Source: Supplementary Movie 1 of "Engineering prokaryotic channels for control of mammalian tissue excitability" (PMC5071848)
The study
The authors use lentiviruses to put small bacterial voltage-gated sodium channels, together with other membrane proteins, into mammalian cells, and test what this does to the cells' electrical behaviour.

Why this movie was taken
It belongs to the first test of the approach. Adult human dermal fibroblasts stably express the bacterial sodium channel NavRosD G217A, the potassium channel Kir2.1 and the gap junction protein connexin-43. Confluent monolayers, with cells randomly oriented or aligned, were stained with the voltage-sensitive dye Di-4-ANEPPS and stimulated at 37 °C with a bipolar point electrode (10 ms pulses, 1 Hz). An array of 504 optical fibres, 20 mm across, recorded at 2.4 kHz with 750 µm spacing. Colour shows the dye (membrane voltage) signal; no colour key is given, but blue is probably rest and warmer colours depolarisation. The movie opens with a title card. The text cites it for both cell arrangements; which is on screen when is unsure. A clock in seconds is printed (1.212 s in the last frame). Scale bar length not stated.

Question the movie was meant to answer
After a point stimulus, does a voltage signal spread through the monolayer, and if so, with what shape and speed?

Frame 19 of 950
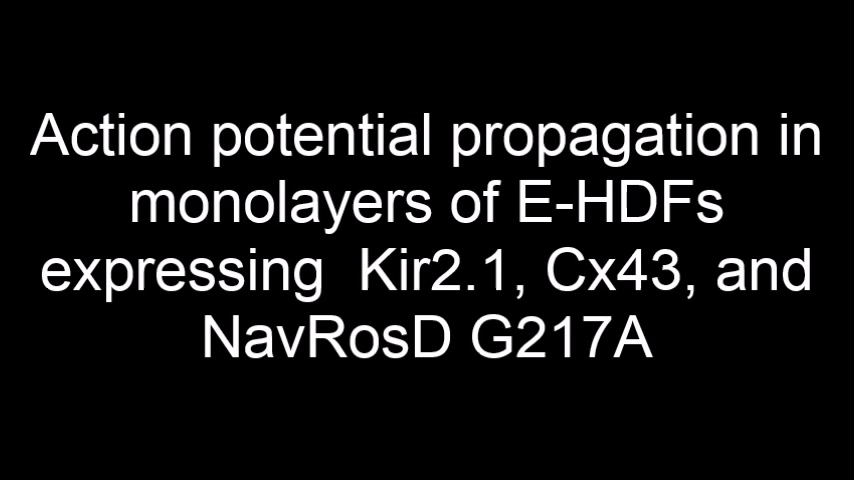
Human dermal fibroblasts do not normally fire action potentials, and these cells have been given three proteins meant to change that. Kir2.1 passes potassium at negative voltages, so it should hold the membrane near the potassium equilibrium potential. That deep rest matters because voltage-gated sodium channels must be closed and available, not inactivated, before a stimulus arrives. NavRosD G217A, a small bacterial channel, should then open on depolarisation and carry the inward sodium current of the upstroke. Bacterial sodium channels generally gate more slowly than vertebrate ones, so the action potential will probably be long. Connexin-43 builds gap junctions through which an excited cell passes current to its resting neighbours, bringing them to threshold in turn.

The experiment asks whether these parts suffice for a regenerating wave. If they do, depolarisation should cross many millimetres at full strength; passive spread through gap junctions alone would fade with distance. Front shape should report coupling: roughly round in randomly oriented cells, elongated along the cell axis in aligned ones, because current crosses fewer junctions per millimetre lengthwise.

No cells or voltage signal are shown yet: the title card only names the three proteins and claims propagation, so the monolayer's resting state and response remain to be seen.

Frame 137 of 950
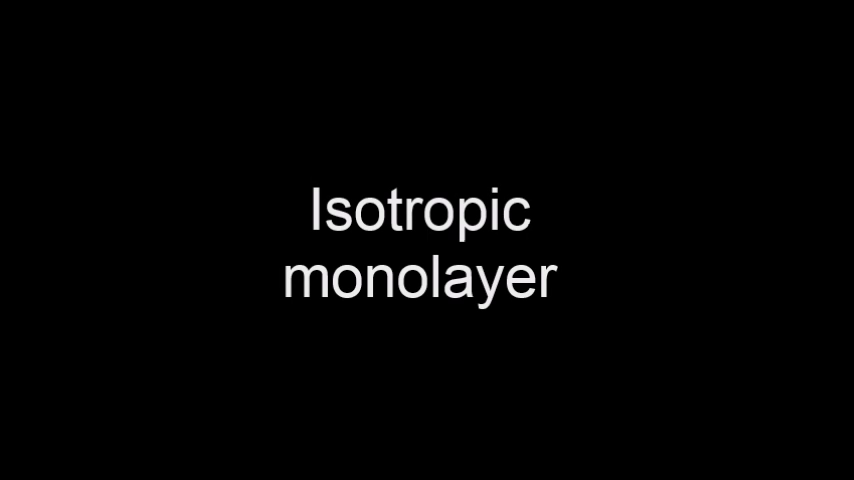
The first preparation to be tested is the randomly oriented one: a second title card reads "Isotropic monolayer", which settles which cell arrangement comes next. No cells or voltage signal have appeared yet, so excitability is still untested here.

Individual fibroblasts are elongated, but with their long axes pointing every way, the directional differences in junctional resistance should average out over the hundreds of micrometres between recording sites. Speed should then be similar in all directions from the electrode, and any lasting departure from a round front would point to something local, such as patchy channel expression, uneven connexin-43 coupling or gaps in confluence. Curvature may also matter: a small, strongly curved front close to the electrode must charge more resting membrane ahead of it than a flatter one, so the wave could start slowly and speed up as it widens.

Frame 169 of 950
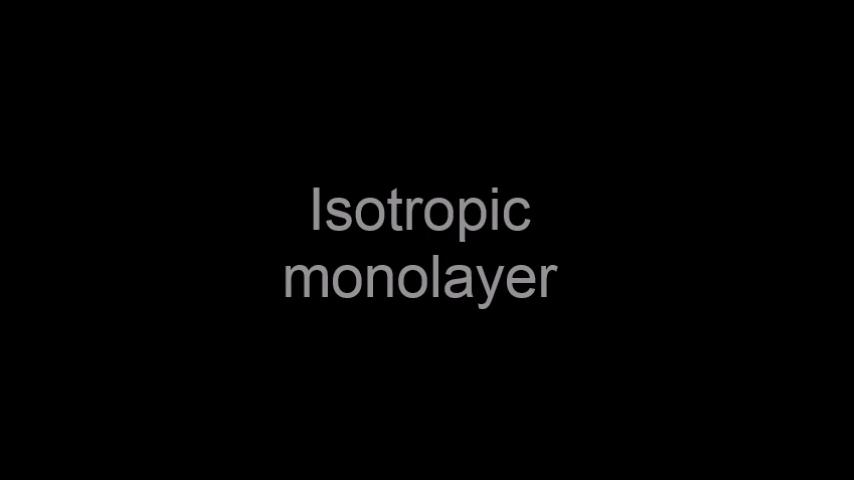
The monolayer has not been shown yet, so its resting voltage and its response to the electrode are still unknown: only the "Isotropic monolayer" title is fading out, and this says nothing about the fibroblasts. When the recording begins, the first thing to judge is whether the sheet rests uniformly before the pulse, as expected if Kir2.1 holds the cells negative and connexin-43 evens out differences between neighbours. Patches already depolarised would probably mean weak Kir2.1 or damaged cells, where NavRosD G217A could be inactivated and unable to support a wave, although the dye reports relative changes rather than absolute voltage.

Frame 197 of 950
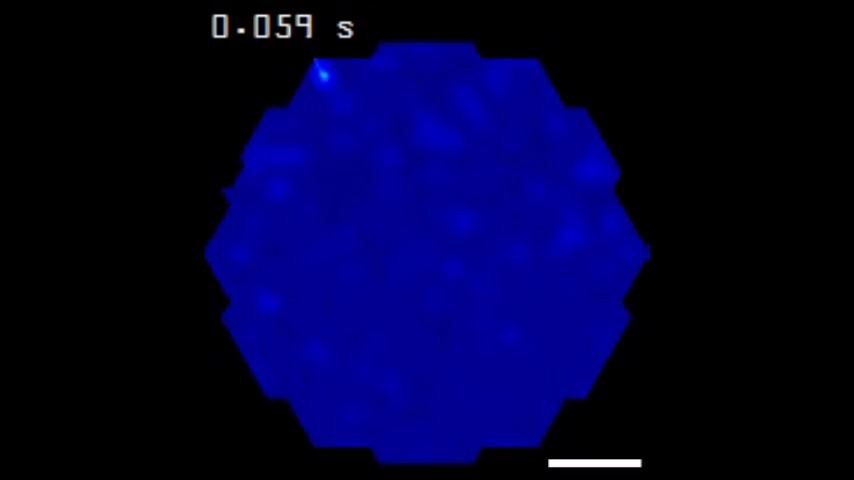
The monolayer is quiet: nearly all of the 20 mm field sits at one low dye level 0.059 s into the recording, so no action potential is under way. Kir2.1 clamping the cells near the potassium potential and connexin-43 evening out neighbours would give such a calm sheet and leave NavRosD G217A closed and available. The evenness itself is weak support, though, because an optical voltage signal is read as change from each site's own baseline; cells resting at different voltages, or all partly depolarised, could look just as flat. The faint scattered patches are weak and unconnected, so they are more likely recording noise than cells firing on their own.

One spot at the edge of the field is clearly higher, about the width of one recording site and so pooling many cells. It may be tissue starting to depolarise near the electrode, or just a noisy edge fibre. If the pulse has brought enough sodium channels to threshold there, neighbouring sites should follow; a subthreshold response should stay local and decay. No wave is visible yet.

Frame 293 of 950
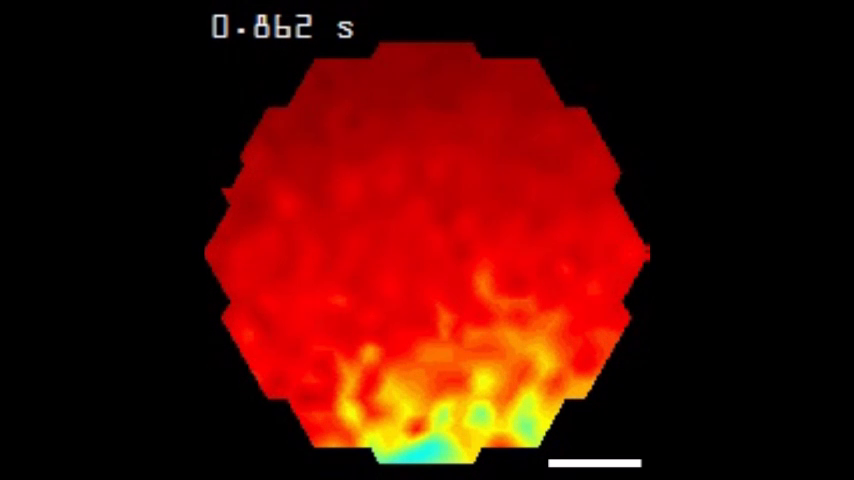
The engineered fibroblasts fire and pass a regenerating action potential from cell to cell. Depolarisation appears at 0.092 s as a small patch just inside the edge opposite the bright spot, probably at the electrode, so that spot was probably a noisy site. The front advances inward at under 2 cm/s for its first 0.1 s, then holds about 3 cm/s and has crossed almost the whole 20 mm field by 0.73 s. A small convex front spreads its current over more resting membrane, which slows conduction in heart models (PMC3817246) and probably does here, although sideways spread is already near 2.5 cm/s. Passive spread would keep slowing and blurring, but each region still rises in about 30 ms, so NavRosD G217A is probably opening anew in each group of cells reached through connexin-43. The smooth, broadening arc fits isotropic coupling; small ripples may reflect local differences in coupling or expression.

Recovery is far slower than the upstroke. At 0.862 s only tissue near the entry edge is clearly repolarising, over 0.6 s after firing, probably because NavRosD inactivates slowly and Kir2.1 passes little outward current until the voltage falls. The first-excited cells broadly recover first, but patchily, perhaps because channel balance varies between cells.

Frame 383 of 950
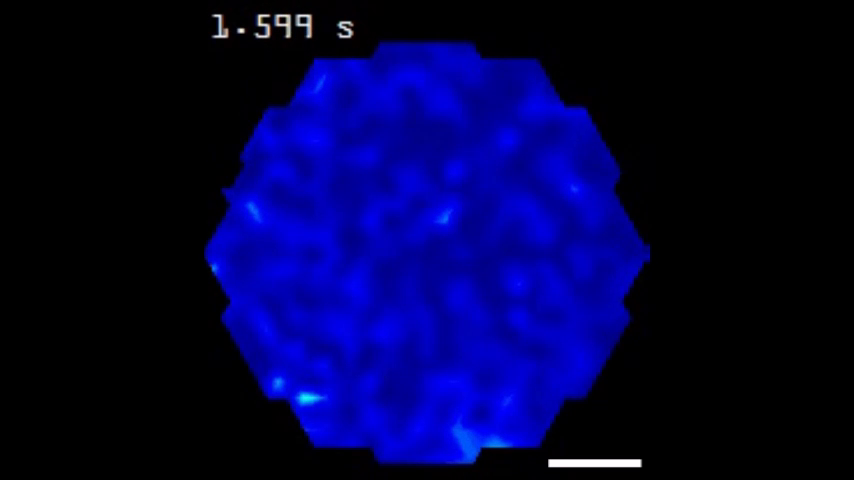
The fibroblasts repolarise as a second wave that follows the first: tissue near the entry edge is back at its low level by about 1.0 s, the middle by about 1.25 s and the far edge by about 1.5 s. Recovery travels at about 4 cm/s, faster than the upstroke, so although cells stay depolarised for roughly 0.8 s, those that fire late have shorter action potentials: at half height, about 0.72 s near the entry edge and 0.64 s at the far edge. Connexin-43 coupling probably causes this, since late cells pass current back to recovering neighbours, prolonging the early action potentials and shortening the late ones, as in rat heart (PMC3792354).

Each region sags slowly, then falls ever faster over about its last 0.3 s, the lower half taking only about 0.12 s. NavRosD inactivation probably sets the slow sag, and the fall in voltage then relieves the polyamine block of Kir2.1, so its outward current speeds the return to rest.

A few spots stay slightly raised at fixed places, more likely poor recording sites than active cells. No second wave follows, although at 1 Hz one would be due; the pulses may have ended, or the tissue may still be refractory.

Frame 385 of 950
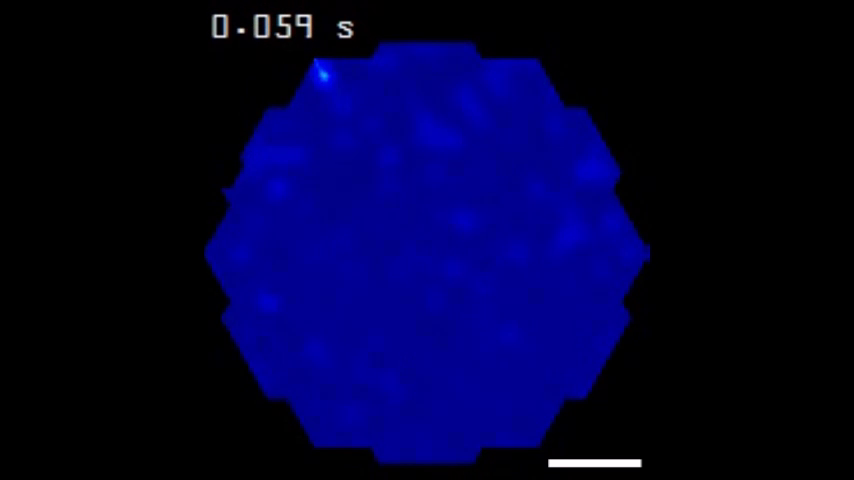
The fibroblasts did not undergo a sudden recovery here: the clock jumps from 1.599 s back to 0.059 s, so the display has returned to a sheet that has not yet been excited. The low, even signal and single raised edge spot match the resting state described at this clock time before the first wave. This is therefore probably a replay of the same isotropic recording, though a separate recording is not yet excluded. If so, the wave that follows should enter opposite that spot again, and it would not count as a second response or show that the tissue can follow 1 Hz pacing.

The comparison does qualify the recovery: at 1.599 s the sheet was more mottled and slightly higher than this resting level. Some cells may still have been a little depolarised, but dye bleaching or baseline drift could produce the same patchiness, so complete return to rest is unproven.

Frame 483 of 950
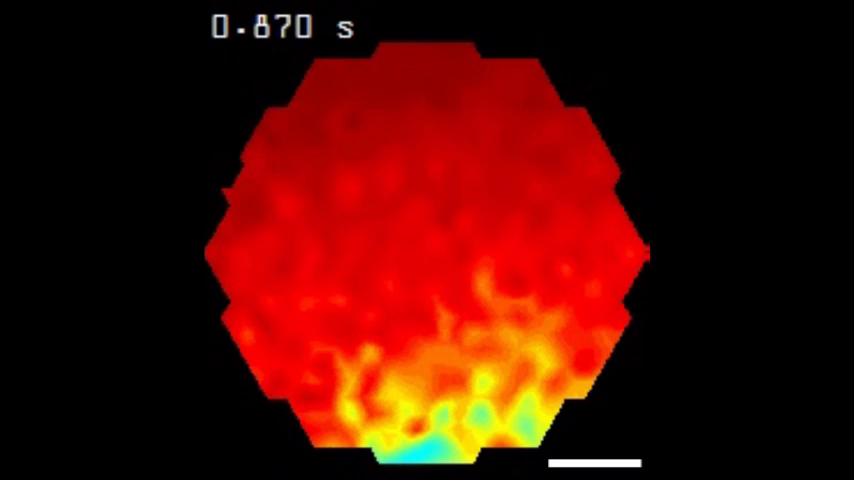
The fibroblasts again show a wave starting at the same place and following the same times, with even the fine mottling matching, so this is one beat replayed and not evidence of repeatability or of 1 Hz following. The front spreads sideways at about 2.5 cm/s and forward at about 3 cm/s once past its slow start, as expected of a randomly oriented sheet. Its small bulges do not grow, probably because cells in a bulge lose current to more resting neighbours through connexin-43. Every site reaches the top of the scale, but each is probably scaled to its own peak, so the case for regeneration rests on the steady speed and brief upstroke and not on a constant amplitude.

Behind the front, each region's depolarisation peaks and then declines, leaving a slope from recently excited to earliest excited tissue. By 0.870 s the entry region is dropping about 0.7 s after firing, across a ragged zone several millimetres deep. Some spots already low at 0.591 to 0.739 s become low patches in it, so they are probably more than momentary noise. Repolarisation likely depends on a small difference between waning NavRosD current and Kir2.1 current, making it more sensitive than the upstroke to local expression.

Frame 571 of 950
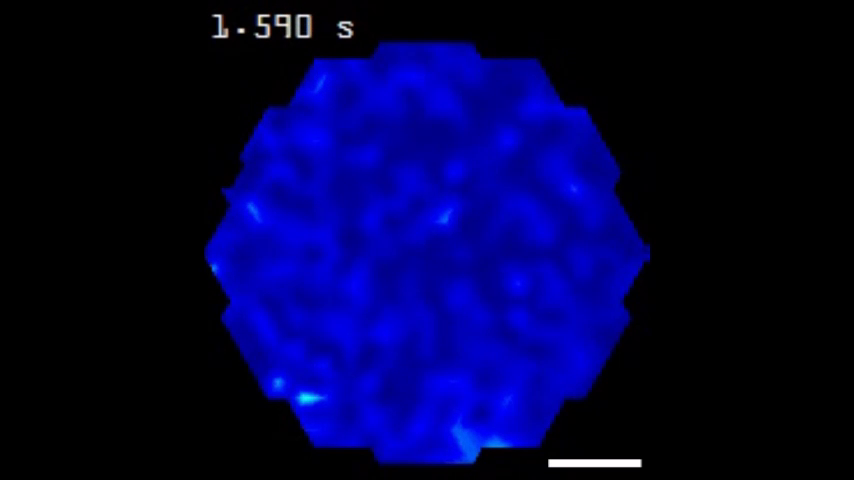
The fibroblasts repolarise in the same order as before, and this pass shows recovery in two parts. Each region first declines slowly and patchily, then falls with growing speed. The edge of the recovered zone advances from the entry side at about 4 cm/s, passing mid-field near 1.23 s, and only remnants at the far edge are still depolarised at 1.476 s. The lower half of the fall takes about 0.12 s, so the recovering band is several millimetres deep, against about 1 mm for the upstroke. A gradual acceleration fits Kir2.1 escaping block step by step as the voltage drops, rather than a sudden switch.

Late islands keep their places: one near mid-field stays above its neighbours from 1.115 to 1.345 s, then sinks almost to their level. Patches a millimetre or so wide therefore probably reflect local differences in NavRosD or Kir2.1 current that connexin-43 coupling does not fully erase, although site-by-site signal quality may contribute. The contrast shrinks at rest, as expected when strong Kir2.1 conductance clamps all cells near one voltage. By 1.590 s the sheet is low and faintly mottled, with no new wave.

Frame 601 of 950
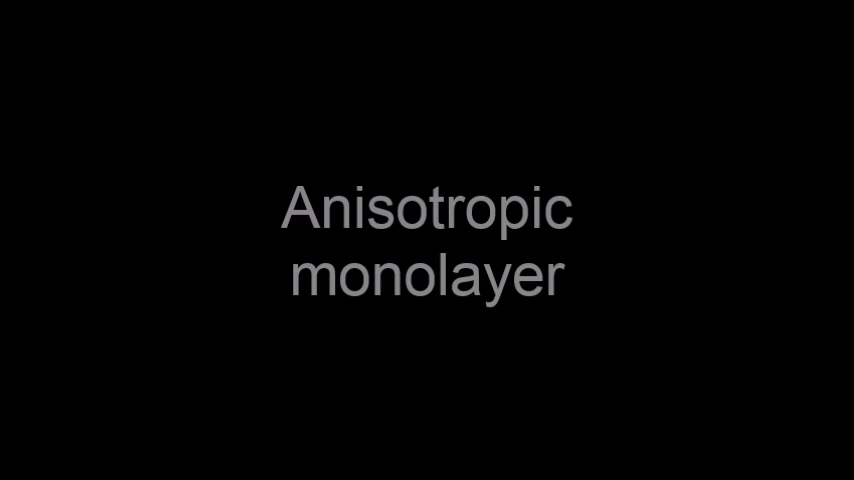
The fibroblasts' alignment is the next variable to be tested: a title card reading "Anisotropic monolayer" ends the isotropic section and means aligned cells come next. No aligned tissue or voltage signal is visible yet, so how it conducts is unknown.

These cells carry the same three proteins, so the comparison mainly isolates tissue architecture. In cable theory, speed scales roughly with the inverse square root of axial resistance; if crossing the cells meets four times the resistance of running along them, the wave should travel about half as fast that way. An elongated front with a lasting fast axis would therefore point to geometry and connexin-43 coupling. Action potential duration depends mostly on NavRosD and Kir2.1, so it should stay near the earlier 0.8 s in both directions, with recovery following the same elongated pattern. A clearly different duration would suggest that alignment, or the particular culture, also changed channel balance.

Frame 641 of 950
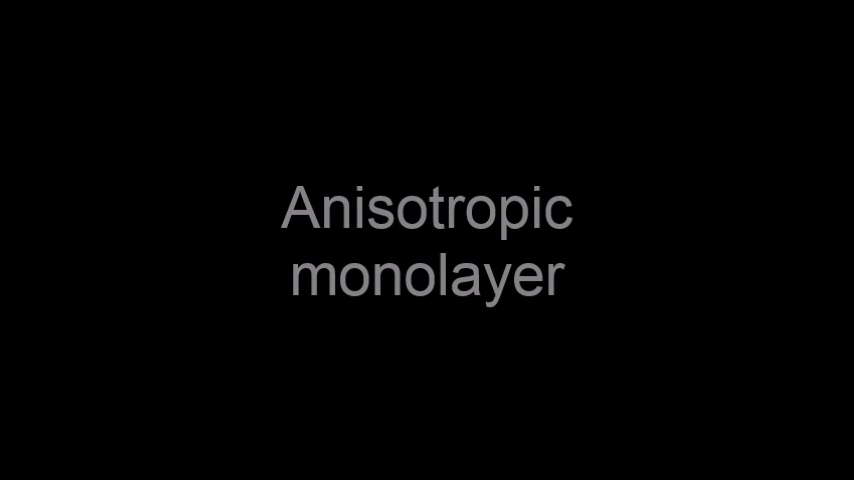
The aligned fibroblasts have not been shown yet, since only the "Anisotropic monolayer" title is fading out. The interval therefore says nothing about their resting state, excitability or conduction.

One point bears on reading the wave to come. Alignment may change more than the direction of the cells: aligned fibroblasts are probably longer and narrower, and connexin-43 may be distributed differently between their ends and sides. A fast axis would therefore show directional coupling without separating cell shape from junction placement. The site where the wave starts matters too. If it enters from an edge, as in the isotropic sheet, only part of the ellipse will be visible, and speeds along and across the cells must be compared from that source. A front that is merely tilted or flattened near the boundary would be weaker evidence than one whose elongation persists as it grows.

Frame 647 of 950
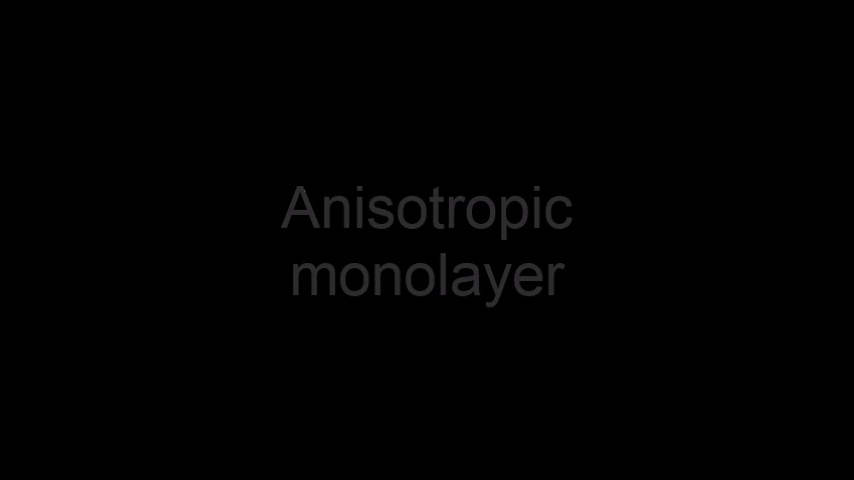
The aligned fibroblasts are still not on screen: the "Anisotropic monolayer" title has only faded further, so their rest, excitability and conduction remain unknown.

One expectation can be added from the isotropic sheet. Its cells stayed depolarised for about 0.8 s while the wave moved at about 3 cm/s, so the excited zone would be roughly 2.4 cm long, slightly more than the 20 mm field. That is why nearly the whole sheet was depolarised at once before recovery began. If NavRosD and Kir2.1 give aligned cells a similar duration, the excited zone should be longer along the cells and shorter across them, in proportion to speed. Across the cells, tissue near the source could then start recovering before the far side has fired, simply because current spreads more slowly that way and without any change in the channels.

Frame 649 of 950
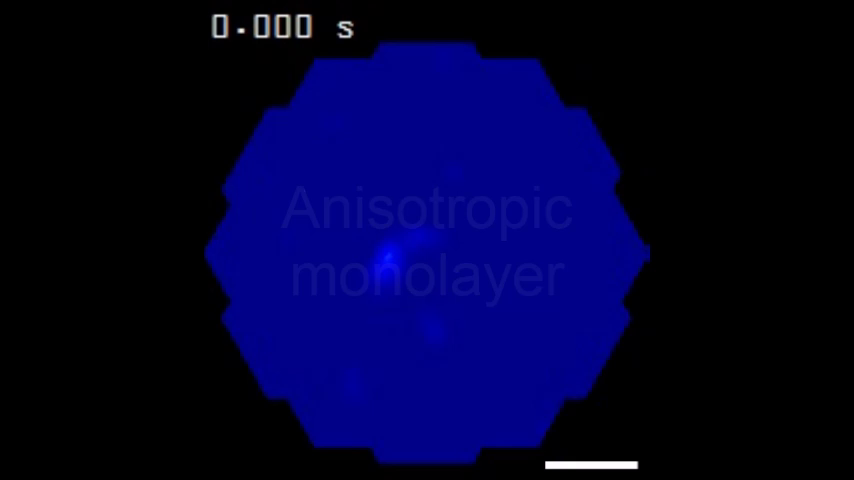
The aligned fibroblasts begin quiet: at 0.000 s almost the whole sheet shares one low dye level, as the randomly oriented sheet did before its wave. NavRosD G217A is therefore probably closed and available to open in most cells. The dye cannot show how negative the cells are, and because each site is probably read against its own baseline, this evenness does not tell us whether Kir2.1 and connexin-43 hold the cells at one voltage.

The exception is a weakly raised patch just off the centre, one to two millimetres long, with a fainter arm and a separate faint spot nearby. It could be cells under the electrode starting to depolarise, but the isotropic sheet had a raised spot that proved unrelated to its wave, so a noisy recording site is as likely. Growth from this patch in the next tens of milliseconds would decide it, and a central source would expose the whole front. Its slightly elongated shape spans too few recording sites to indicate the cell axis.

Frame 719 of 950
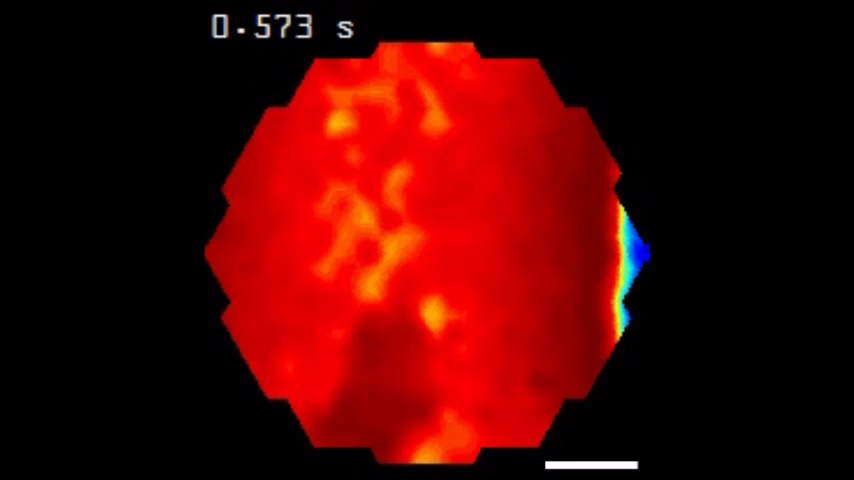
The aligned fibroblasts conduct directionally: depolarisation spreads from the raised near-central patch, now probably the stimulus site, as an ellipse about 11 by 5 mm at 0.098 s. It reaches both lengthwise edges by 0.197 s, at about 5 cm/s along the presumed cell axis. Across it the flanks move at about 1.5 cm/s toward the farther edge and 1.8 cm/s toward the nearer, and the farther edge is still firing at 0.573 s. The isotropic sheet's roughly 3 cm/s lies in between, as expected if alignment redistributes junctional resistance without changing the channels. The front toward the farther edge stays sharp, so slower does not mean failing: NavRosD G217A probably still regenerates the signal. Tissue at the nearer edge rises gradually before the front arrives, perhaps from poor signal or current spreading ahead.

Tissue near the source is already sagging patchily before the last cells fire, although none has reached rest. One wedge, running lengthwise from about 3 mm beyond the source to the edge, rises late and unevenly while tissue beside it fires normally, then stays high longest. Delayed activation or slower NavRosD inactivation could explain it, as could electrode shadowing.

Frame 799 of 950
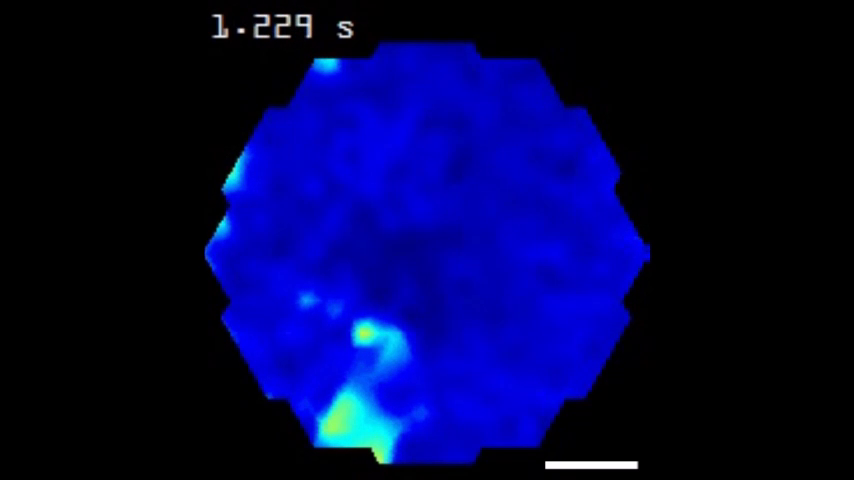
The aligned fibroblasts repolarise with the same directionality as they fired. A strip through the stimulus site recovers first, patchily at 0.688 s and mostly by 0.786 s, beginning near the source and soon spreading along its length. Recovery then moves outward across the presumed cell axis, at 2.5 to 3 cm/s at first and about 1.6 to 1.8 cm/s farther out, and the last-excited edge is at rest by 1.229 s. On the whole it outruns the crosswise upstroke, so action potentials shorten away from the source: at half height, from about 0.62 s to 0.45 to 0.5 s at both flank edges. Late-firing cells are probably pulled down by recovered neighbours through connexin-43; in rat heart too, this shortening is strongest along the slow direction (PMC3792354). Durations are somewhat shorter than in the isotropic sheet, which culture differences could explain.

The wedge beyond the source falls late and stalls at an intermediate level after about 1 s, with fixed, abrupt borders. Well-coupled cells should be pulled down by resting neighbours, so electrode shadowing or a distorted signal now looks likelier than slow NavRosD inactivation, though poorly coupled, damaged cells remain possible. The source stays quiet past 1 s, so following at 1 Hz is still undemonstrated.

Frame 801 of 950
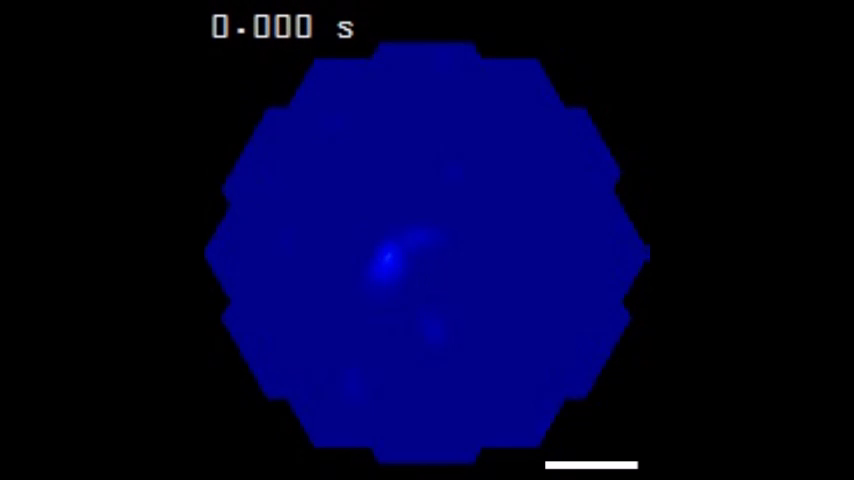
The aligned fibroblasts did not suddenly recover: the clock falls from 1.229 s to 0.000 s and the same near-central patch is already raised, so this is probably a replay of the same recording, starting as or just after the stimulus depolarises cells under the electrode. It would not count as a second response or as 1 Hz following.

The comparison bears on the wedge. At 0.000 s it is as low as its neighbours, whereas at 1.229 s it was well above them, so its plateau arose during the recording. Either those cells failed to repolarise fully or, more likely given the fixed borders, a weak or shadowed signal was distorted or drifted.

